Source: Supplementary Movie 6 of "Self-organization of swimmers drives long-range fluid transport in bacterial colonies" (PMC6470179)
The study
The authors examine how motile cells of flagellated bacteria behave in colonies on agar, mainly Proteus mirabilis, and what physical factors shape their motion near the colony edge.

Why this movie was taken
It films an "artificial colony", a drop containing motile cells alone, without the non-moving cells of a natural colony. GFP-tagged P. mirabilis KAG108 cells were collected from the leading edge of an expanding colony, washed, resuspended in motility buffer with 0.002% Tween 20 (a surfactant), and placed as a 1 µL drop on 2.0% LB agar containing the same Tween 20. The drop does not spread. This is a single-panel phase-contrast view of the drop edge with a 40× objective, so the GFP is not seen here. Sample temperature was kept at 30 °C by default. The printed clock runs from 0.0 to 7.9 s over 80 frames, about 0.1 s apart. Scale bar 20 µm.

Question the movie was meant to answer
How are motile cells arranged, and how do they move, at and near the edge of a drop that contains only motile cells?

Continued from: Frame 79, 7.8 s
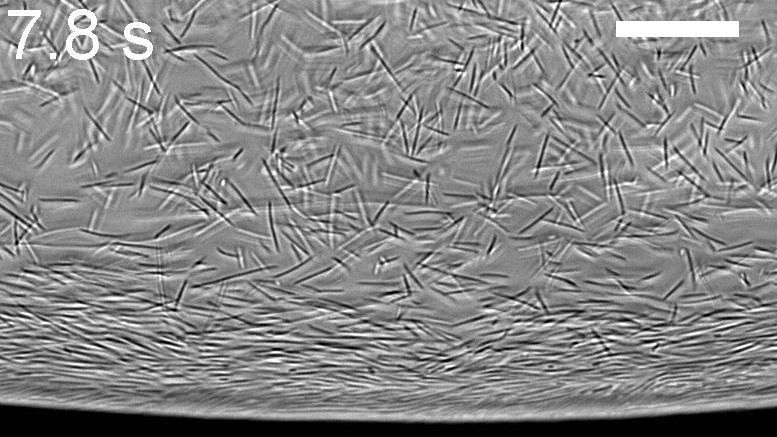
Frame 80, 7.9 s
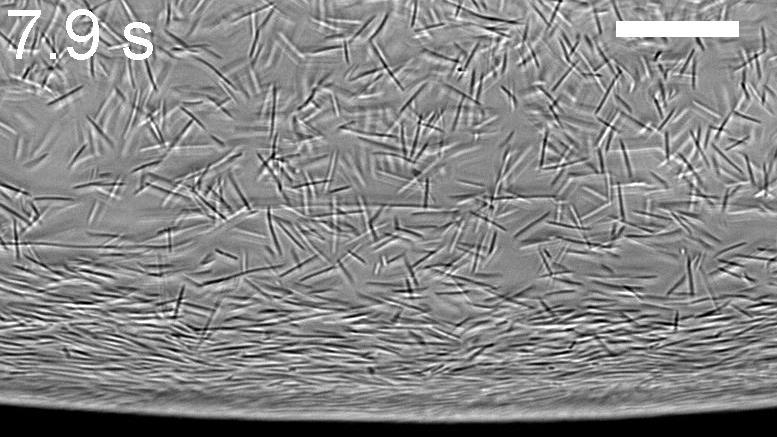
Depth probably helps decide which swimmers the band can turn, and this last tenth of a second fits that. A dark rod already among the inner rows advances about 1 µm edgeward without leaning. Beside it, a steep pair that was barely visible comes into clearer view, still steep and apparently 2–3 µm nearer the edge. Another steep pair fades without turning. Since rods both emerge and fade while holding their angle, a change of depth explains this better than alignment.

The two inward-heading rods appear to continue away from the edge by roughly 1–2 µm, although neither can be traced back into the dense band.

Just inside the band, a nearly straight line some 25 µm long lies parallel to the edge. It could be one very elongated cell or several rods sliding end to end. The rim stream advances another 1.5 µm or so in the direction it has held throughout, and the drop edge remains fixed, so the movie ends with exchange at the fringe and steady circulation at the boundary.

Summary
Flagella drive *P. mirabilis* rods through a fluid film that holds them at its edge, and there motion in many directions becomes motion along the boundary. From 0.0 to 7.9 s the cells keep three zones. In the outermost 5–6 µm, rods leaning about 10° off the edge slide as one coherent stream at about 15–16 µm/s, clockwise around the drop as displayed, with their leading ends toward the edge. Behind it, a dense band reaching about 20 µm inward lies nearly parallel to the edge and reshuffles within 0.2 s. Beyond that, a loosely scattered interior swims in all directions, mostly at 7–16 µm/s. The aligned band extends some 3 µm farther inward after 6 s.

A raft arriving at 1.7 s leaned over and merged with the band by 2.2 s, and a splayed fan flattened at 5.0–5.3 s. Other steep rods crossed aligned rows without turning (4.5, 6.8–7.5 s) or faded, probably by changing depth (6.4, 7.8 s). Rods near the fringe also swam inward (7.1–7.9 s). Arrival, turning and sliding probably sustain the band, while the drop edge stayed in place.

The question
Motile cells alone form an aligned band at the edge and move along it in an organised way. The rim stream keeps one direction at all times. In the band behind it, cells can rarely be followed individually, but the pattern shifts weakly the opposite way; at the inner fringe, 20–24 µm from the edge, trackable rods parallel to the edge move both ways, with roughly 60% opposite to the rim. In a companion fluorescence film of such a drop, the rim again runs one way at about 15 µm/s and the band behind carries two-way traffic slightly favouring the opposite direction. Two adjacent, oppositely biased streams are therefore likely: the outer one is clear here, the inner one only a weak net bias.

Steep rods close to the fringe (18–26 µm from the edge) mostly head edgeward, about four or five for each heading inward, whereas deeper in the drop the two are nearly balanced. Cells must return in some other posture, perhaps at shallow angles or out of focus, because no departure from the dense band could be traced. How the streams first formed remains open.

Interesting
1. The rim stream has a fixed handedness and its rods nose toward the edge. Flagellar rotation gives swimmers a handed turn near surfaces: *E. coli* curves clockwise near a solid and counterclockwise near a liquid–air surface (PMC4438609). Cells held near different faces of the film could therefore circulate oppositely. The stream is certain, this cause a guess. Comparing many drops, and mutants that cannot switch flagellar rotation, and locating cells in depth, would test it.

2. Steep rods cross aligned rods with little turning of either set (6.0, 6.8 s), so the inner band may hold stacked layers, with turning limited to rods sharing one. I am moderately confident; fast three-dimensional imaging of sparsely labelled cells, with film thickness measured, would test it and reveal departures.

3. A small dark object about 8 µm from the edge, just behind the rim stream, stays put through nearly the whole movie while neighbours reshuffle; another, about 13 µm in, holds its place for roughly 5 s. If they are attached cells, they could be early non-moving cells, but debris is equally possible; my confidence is low. Longer imaging of the GFP with a membrane or viability dye would distinguish these and show whether others accumulate there.

